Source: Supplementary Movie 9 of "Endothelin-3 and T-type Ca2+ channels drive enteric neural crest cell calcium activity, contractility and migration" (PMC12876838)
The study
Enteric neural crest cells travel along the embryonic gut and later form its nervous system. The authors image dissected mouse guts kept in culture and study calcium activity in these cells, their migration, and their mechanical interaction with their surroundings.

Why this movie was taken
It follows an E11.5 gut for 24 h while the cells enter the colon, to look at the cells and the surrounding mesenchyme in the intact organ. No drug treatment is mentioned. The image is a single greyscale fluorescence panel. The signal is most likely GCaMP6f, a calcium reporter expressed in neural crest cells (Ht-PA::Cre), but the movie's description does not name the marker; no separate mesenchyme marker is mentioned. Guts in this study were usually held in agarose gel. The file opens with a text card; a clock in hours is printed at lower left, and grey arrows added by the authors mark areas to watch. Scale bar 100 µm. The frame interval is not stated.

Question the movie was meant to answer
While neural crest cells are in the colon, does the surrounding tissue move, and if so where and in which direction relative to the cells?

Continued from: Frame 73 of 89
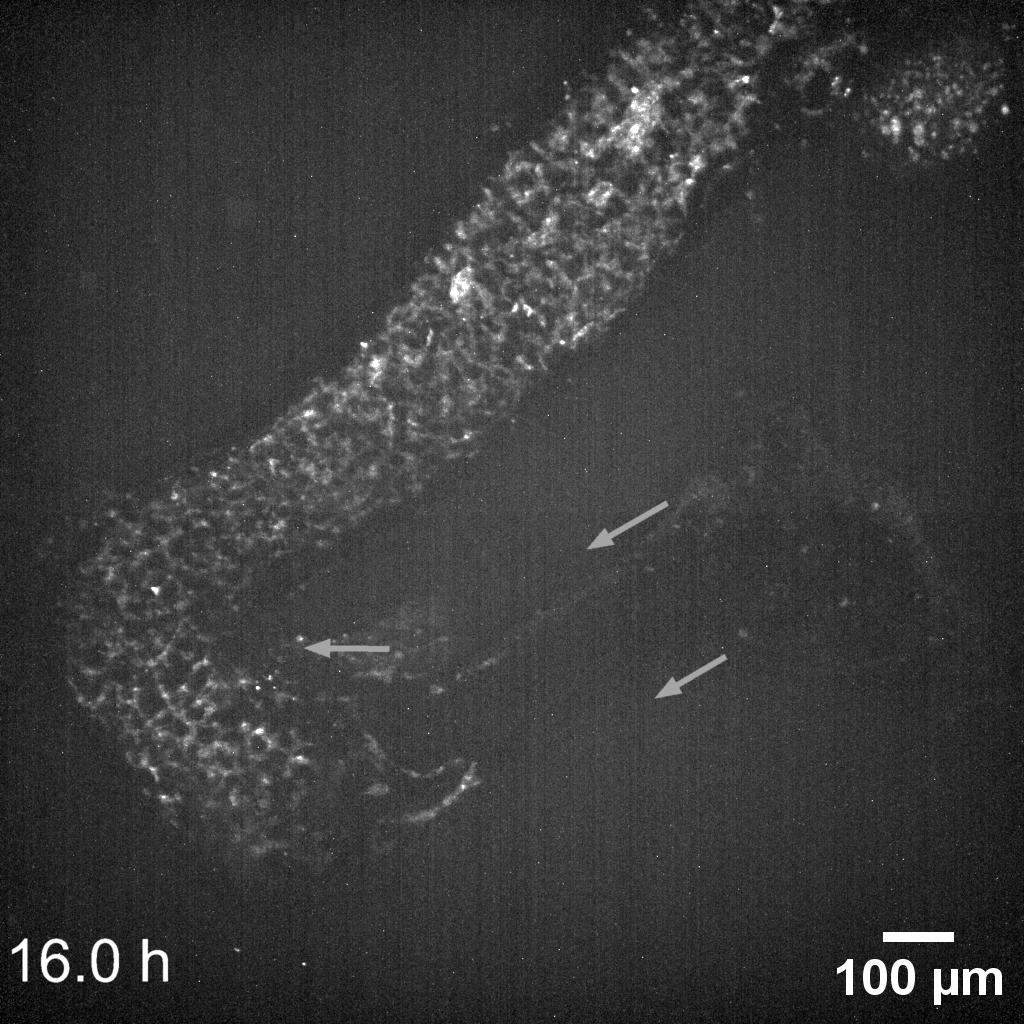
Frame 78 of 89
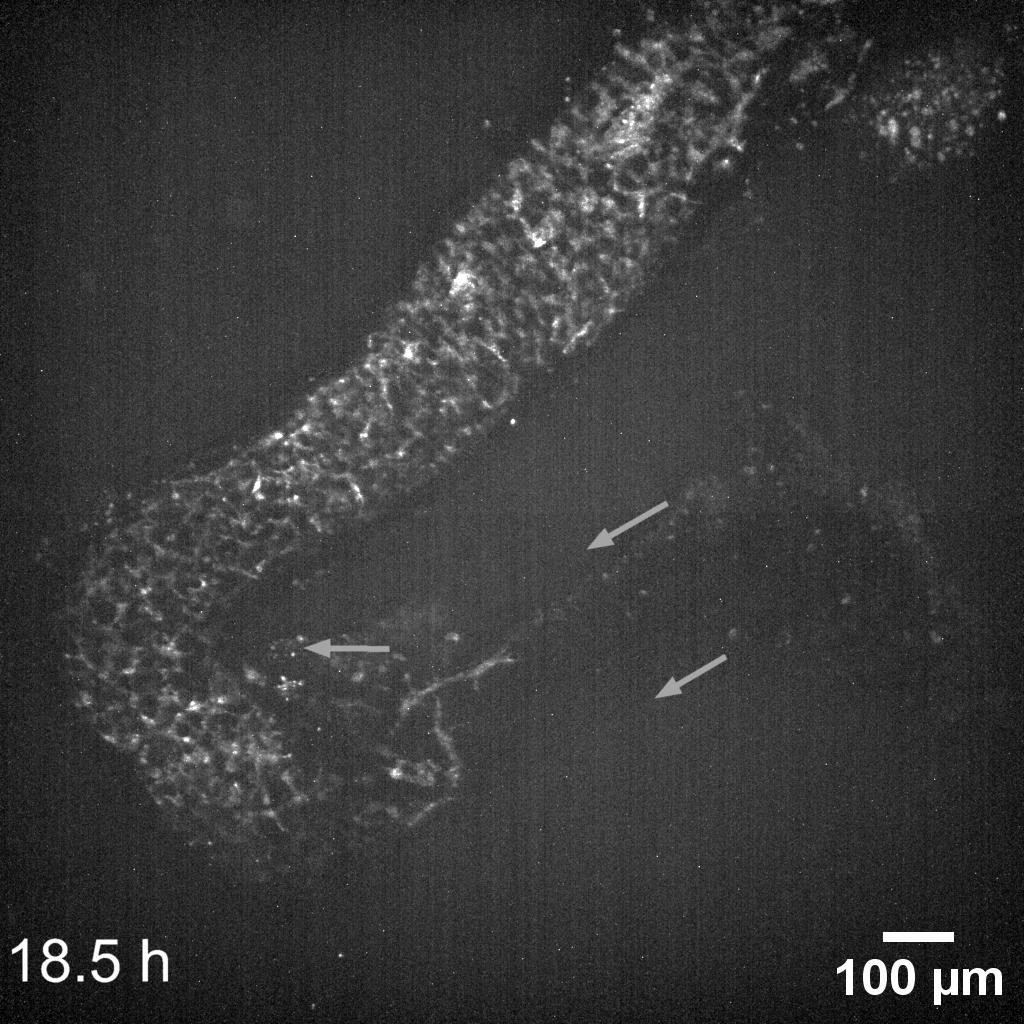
The ENCC chains at the colon's entrance are linking to each other, and for the first time several parts of the tissue move backward together. On the inner side, separate short segments merge into one continuous chain by 18.5 h. Its tip ends only about 15 µm beyond the segment already there at 16.0 h, so this is mostly joining or brightening rather than new territory. A strand from the outer chain now runs across toward it, suggesting that contacts guide the network.

The outer chain's leading edge slips back about 25–30 µm, mostly after 17.5 h, and the inner chain's branch point moves some 40 µm toward the caecum after 16.5 h. Ahead of the chains, the speck near the lower arrow drifts the same way by about 10 µm, and a fainter one nearer the front by about 23 µm between 16.5 and 18.5 h. The large ileal cluster and a more distant colonic speck barely move. A shift that is larger close to the cells fits local traction on mesenchyme, but chain retraction or slight bending of the colon could contribute.

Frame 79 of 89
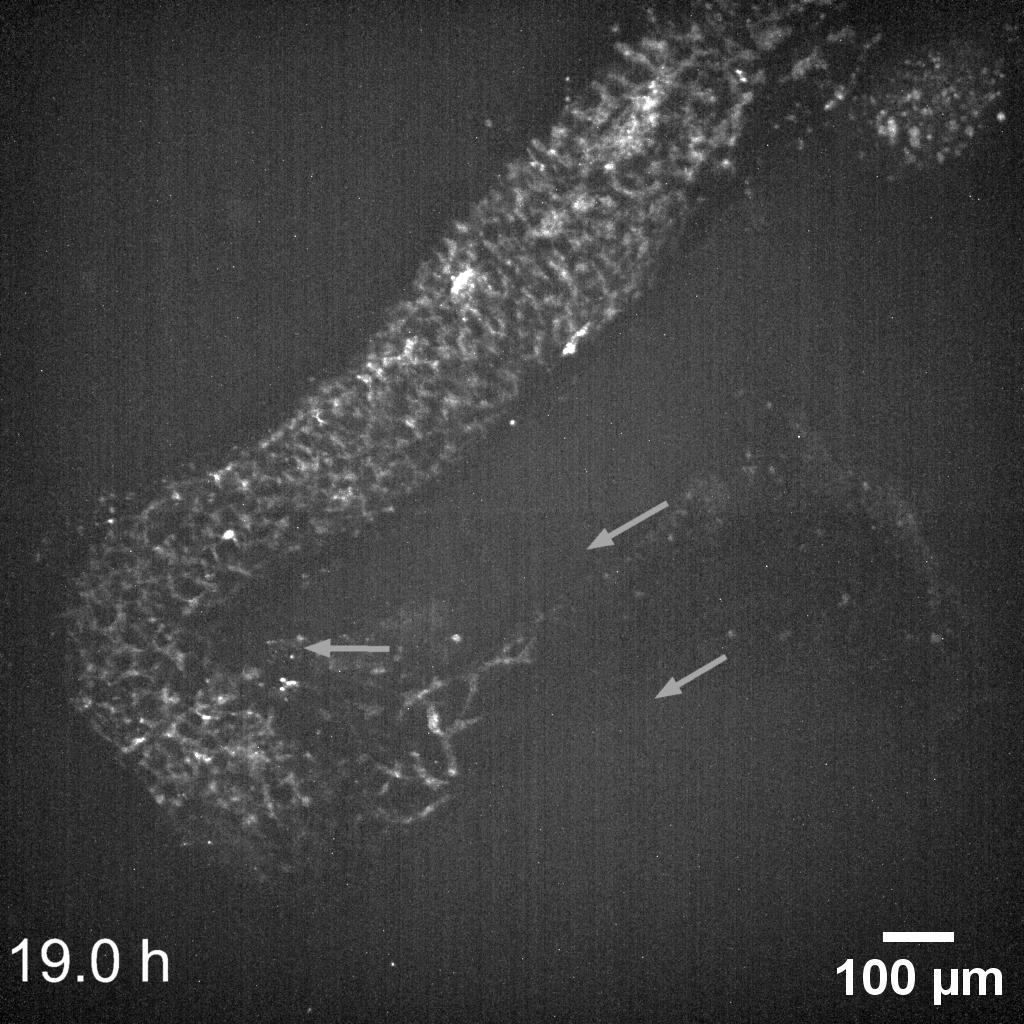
The inner ENCC chain extends along the colon while its lateral links to the outer chain increase. Its tip splits into two branches, the clearer one about 25–30 µm beyond the 18.5 h tip. Faint signal already lay ahead of the other branch, so that one may be partly brightening. Behind the fork, a new strand joins this chain to the cross-strand, whose middle brightens and puts out a short side branch. Probably, leading cells probe ahead while side contacts turn parallel chains into a mesh. The outer chain's edge slips back only about 5 µm.

In the ileum, a border cell flares in place and other cells fade, while a round cell brightens about 80 µm from one that disappeared. Calcium changes in separate cells explain this better than crawling.

Two colonic specks, one near the lower arrow, shift about 4–6 µm toward the caecum while the large ileal cluster stays put. This continues the earlier direction as the inner chain advances, which fits traction, but a single step is near measurement error and slight bending could produce it.

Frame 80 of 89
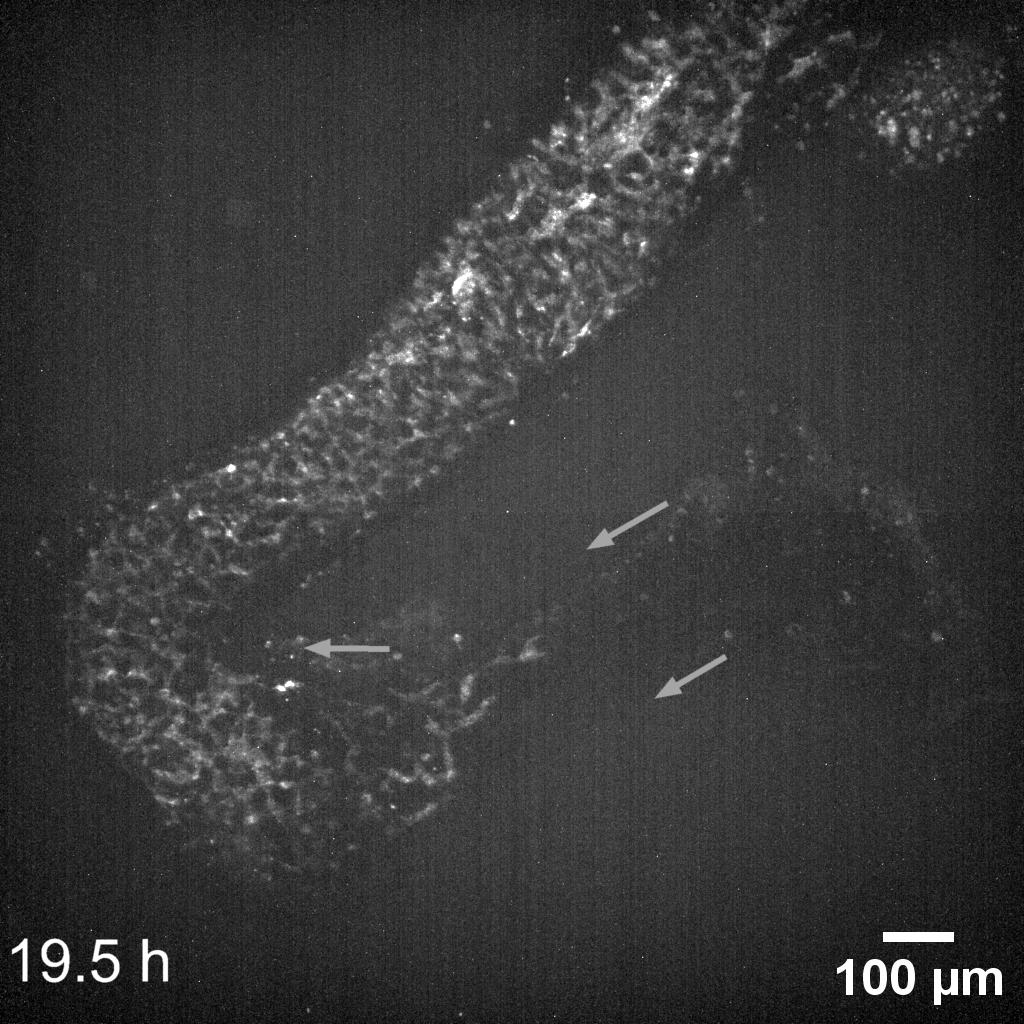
The front ENCCs now keep one path and extend another. The inner chain's fork does not last: a single strand replaces the two branches, ending in a brighter, cell-like swelling no more than about 15 µm beyond the earlier tips. Probably one branch retracted or merged, so the fork looks more like brief probing. The side branch on the cross-strand, by contrast, lengthens by roughly 30 µm along the colon, while its base stays nearly fixed. The link between the two chains now contains a bright elongated cell, as the bright cell about 65 µm away fades; separate calcium changes explain this better than such fast crawling.

In the ileum, the border cell that flared at 19.0 h dims again, a reversible change that favours signalling.

The speck near the lower arrow shifts only about 5 µm toward the caecum in this half-hour, but such steps have added up to nearly 30 µm since 14.5 h. Specks at the left arrow and in the distant colon have no comparable net shift. The backward motion is therefore slow, sustained and local, which favours traction near the cells over drift of the whole organ.

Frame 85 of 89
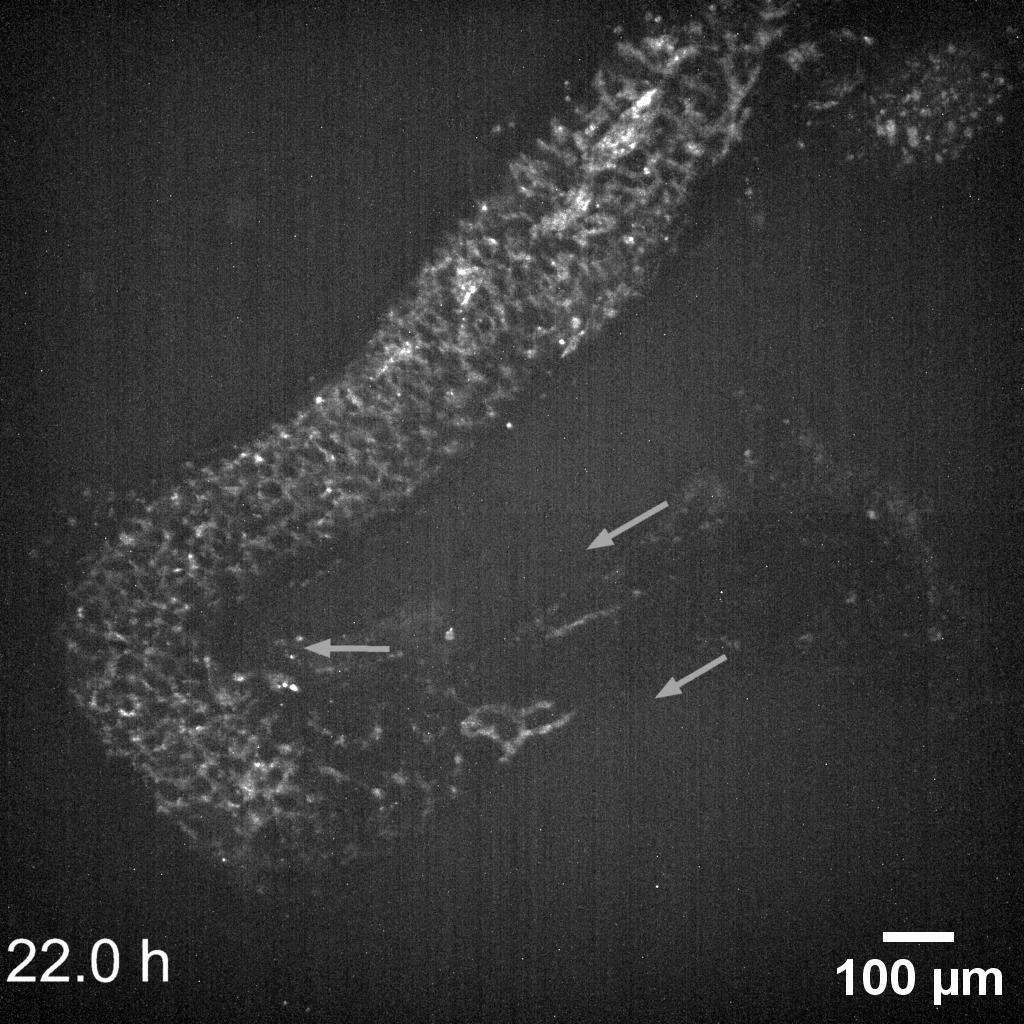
The leading ENCCs now make their most sustained advance into the colon. The inner chain's tip moves about 125 µm in 2.5 h. Its bright body travels with it until 21.0 h, then stalls while a thin end keeps reaching forward, so a cell that first crawled probably now extends a long process along the colon's axis. The slender strand looks separate from the cells behind, perhaps still joined by dim processes. The cross-strand's side branch gains a similar distance, then its strands fold into a compact loop with forward prongs. Behind it, the mesh breaks into sparse segments. Cells have probably moved forward and exchanged contacts, although dimming could exaggerate the gap.

The tissue ahead keeps creeping the other way. The lower-arrow speck moves about 8 µm toward the caecum and separates into two neighbouring spots around 20.5–21.0 h, possibly by cell division. A speck just ahead of the inner tip approaches the caecum by about 15–20 µm before the strand reaches it, and one beside the inner chain by about 10 µm, mainly after 21.0 h. Specks by the left arrow and in the distant colon show no lasting caecum-ward shift. Opposing motion close to advancing cells is what traction would produce, though local bending could contribute.

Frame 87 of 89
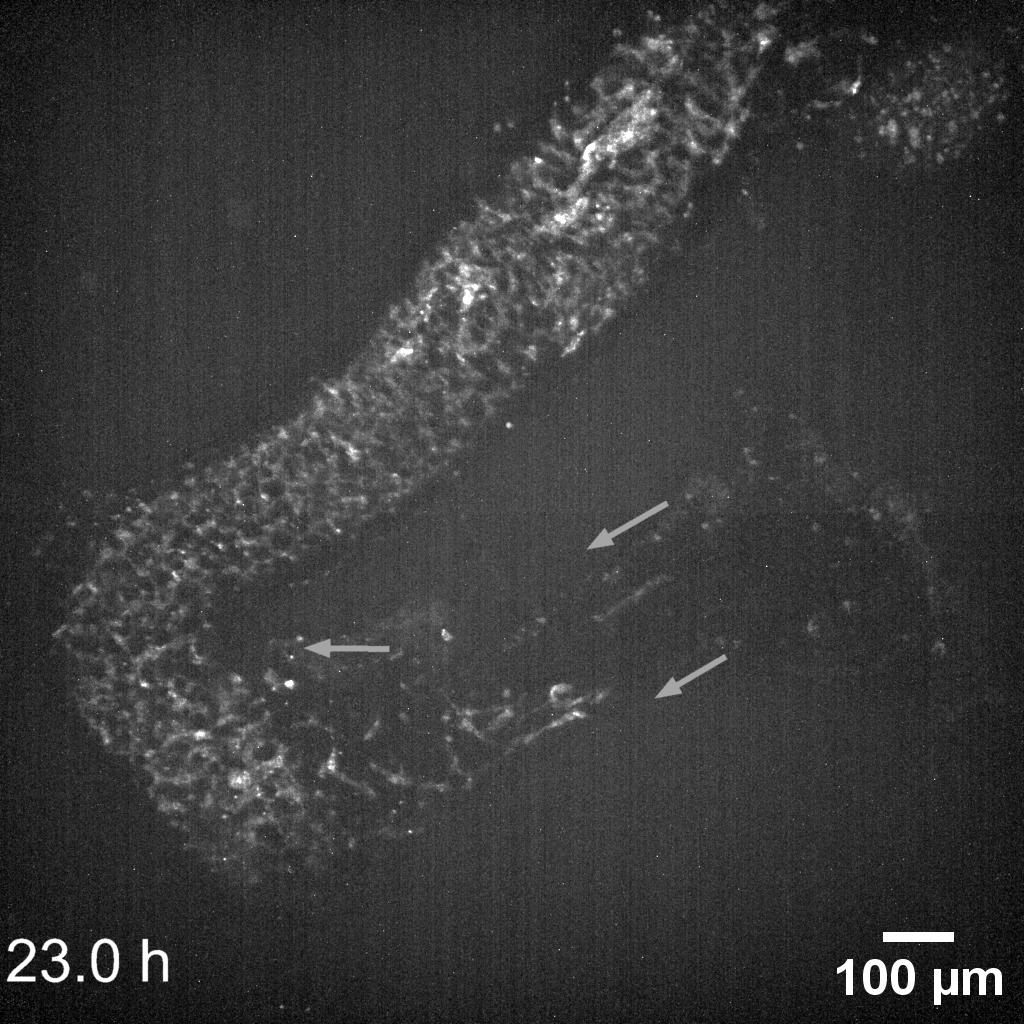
The pioneer ENCCs keep pushing along the colon. Between 22.0 and 22.5 h the inner strand's tip gains about 60–70 µm while its rear hardly moves, so it lengthens. By 23.0 h the tip advances only slightly and the rear part, which had kept its place, is no longer seen, so the visible strand shortens. Protrusion followed by release of the rear would look like this, but so would fading of a trailing process or cell, and the bright body is not seen travelling between the two positions.

The outer group's loop opens into two nearly parallel strands, their tips advancing about 60 µm, mostly before 22.5 h. A dim strand also links them toward the caecum more continuously by 23.0 h, so followers probably remain in contact.

The speck beside the inner chain slips about 8 µm toward the caecum, and the left one of the pair near the lower arrow about 4 µm, while its partner and the specks at the left arrow stay in place. Those in the distant colon show no common direction. The cells thus advance roughly ten times faster than the tissue moves back, as expected if they pull against mesenchyme that yields only slowly.

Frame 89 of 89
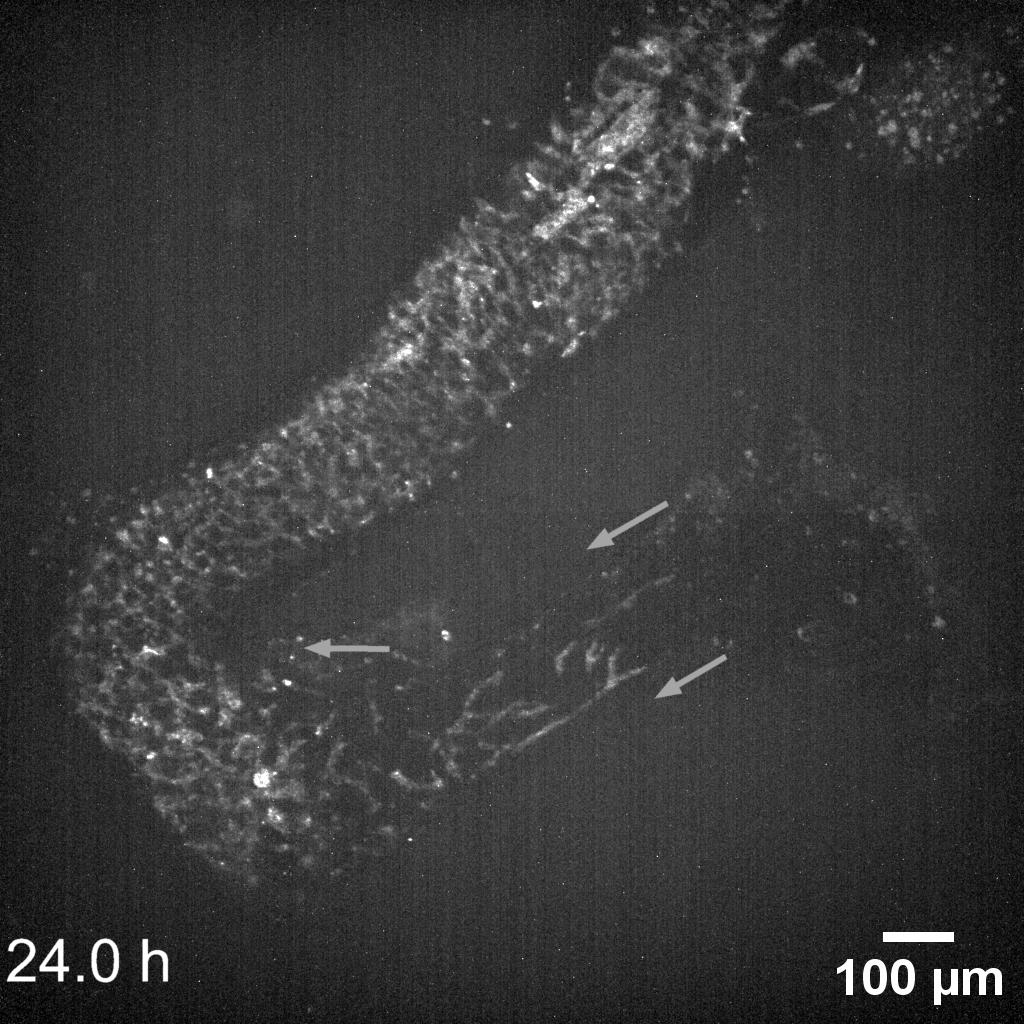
The ENCCs end the culture still pushing into the colon, with the outer chain now advancing fastest while the inner strand still reaches farther. The outer tip gains about 60 µm along the colon's outer side, mostly after 23.5 h, as its strands merge into one long, nearly straight line. Beside it, the compact loop opens by 23.5 h, and by 24.0 h several short, cell-sized prongs lie across the colon's axis toward the inner chain. Leaders probably extend the track while neighbours probe sideways to make links. The inner strand's tip stays put; its rear dims at 23.5 h, then reappears where it lay before. Its apparent shortening was therefore probably dimming rather than release of the rear.

Both spots of the pair near the lower arrow move a further 7 µm or so toward the caecum in this last hour, while specks beside the inner chain and at the left arrow stay fixed and distant ones share no direction. Since 14.5 h the lower-arrow landmark has moved about 45 µm, roughly 5 µm/h, against the direction of the cells. Backward motion ahead of the front is thus sustained and local, as ENCC traction would predict, although without a mesenchymal marker the landmark's identity remains uncertain.

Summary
Enteric neural crest cells colonise the gut as interconnected chains, with leaders exploring open mesenchyme while followers join them into a mesh. At 0 h, they had populated the ileum and reached the caecum. During the first 9 h, they mainly spread and rewired there. A group beyond the caecum became visible by 9.5–11 h, although fluctuating contrast, especially around 11.5–12 h, obscured its arrival. From 14.5 h, chains were visible in the proximal colon. They linked across the tube by 18.5 h, and the inner tip then advanced about 125 µm between 19.5 and 22 h. At 24 h, the outer chain was advancing faster, but the inner strand still reached farther. While they advanced, landmarks in the tissue just ahead crept toward the caecum. Ileal cells flickered in place throughout, probably through calcium activity. Ileal landmarks were stable between neighbouring frames, but shifted by tens of micrometres over the day, so slow change in organ shape cannot be excluded.

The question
Yes, locally, in the second half. Several features in the colon ahead of the front moved toward the caecum, opposite to the advancing cells. The best landmark, near the lower arrow, moved about 45 µm between 14.5 and 24 h, about 5 µm/h, and continued after it separated into two spots (frames 70–89). A fainter one nearer the front moved about 30 µm in 3 h (frames 74–80), another near the inner tip 15–20 µm (frames 78–83), and a speck beside the inner chain about 10–15 µm (frames 84–87). The inner chain's branch point slipped back some 40 µm (frames 74–78). The nearest distal speck, only about 140 µm beyond the lower-arrow one, and specks along the mesenteric border showed little net shift. One feature in between moved away from the caecum. The left arrow's specks did not move. Whole-organ drift therefore does not explain the motion; its direction and place fit traction, and ENCCs have been shown to pull on collagen gel as they migrate (PMC4757826). Local bending, tissue growth or crawling of the landmark cells could contribute, the first half offered too few landmarks, and force was not measured.

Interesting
1. Cells spread around the caecal end for hours before clear colonic advance. The caecum may retain cells through local attractants such as GDNF, or a deeper front may have escaped detection; cells crossing the mesentery also make the E11.5 front hard to define (PMC4101823). Low to moderate confidence; volumetric tracking with local RET inhibition or displaced GDNF sources could distinguish these.

2. Colonic chains alternated between extending lengthwise and forming cross-links, ending with short transverse prongs at 24 h. Lateral contacts might stabilise leaders or set up the later network. High confidence in the pattern, low in its function; membrane-labelled cells imaged every few minutes, with selected links laser-cut, would test whether leaders stall.

3. Several compact ileal clusters gave way to elongated streaks along the gut axis by 24 h. They could be early neurite bundles, aligned cells or a change in focal plane. Moderate confidence in the change, low in its identity; staining for TUBB3, PHOX2B and SOX10 with confocal depth imaging would help.

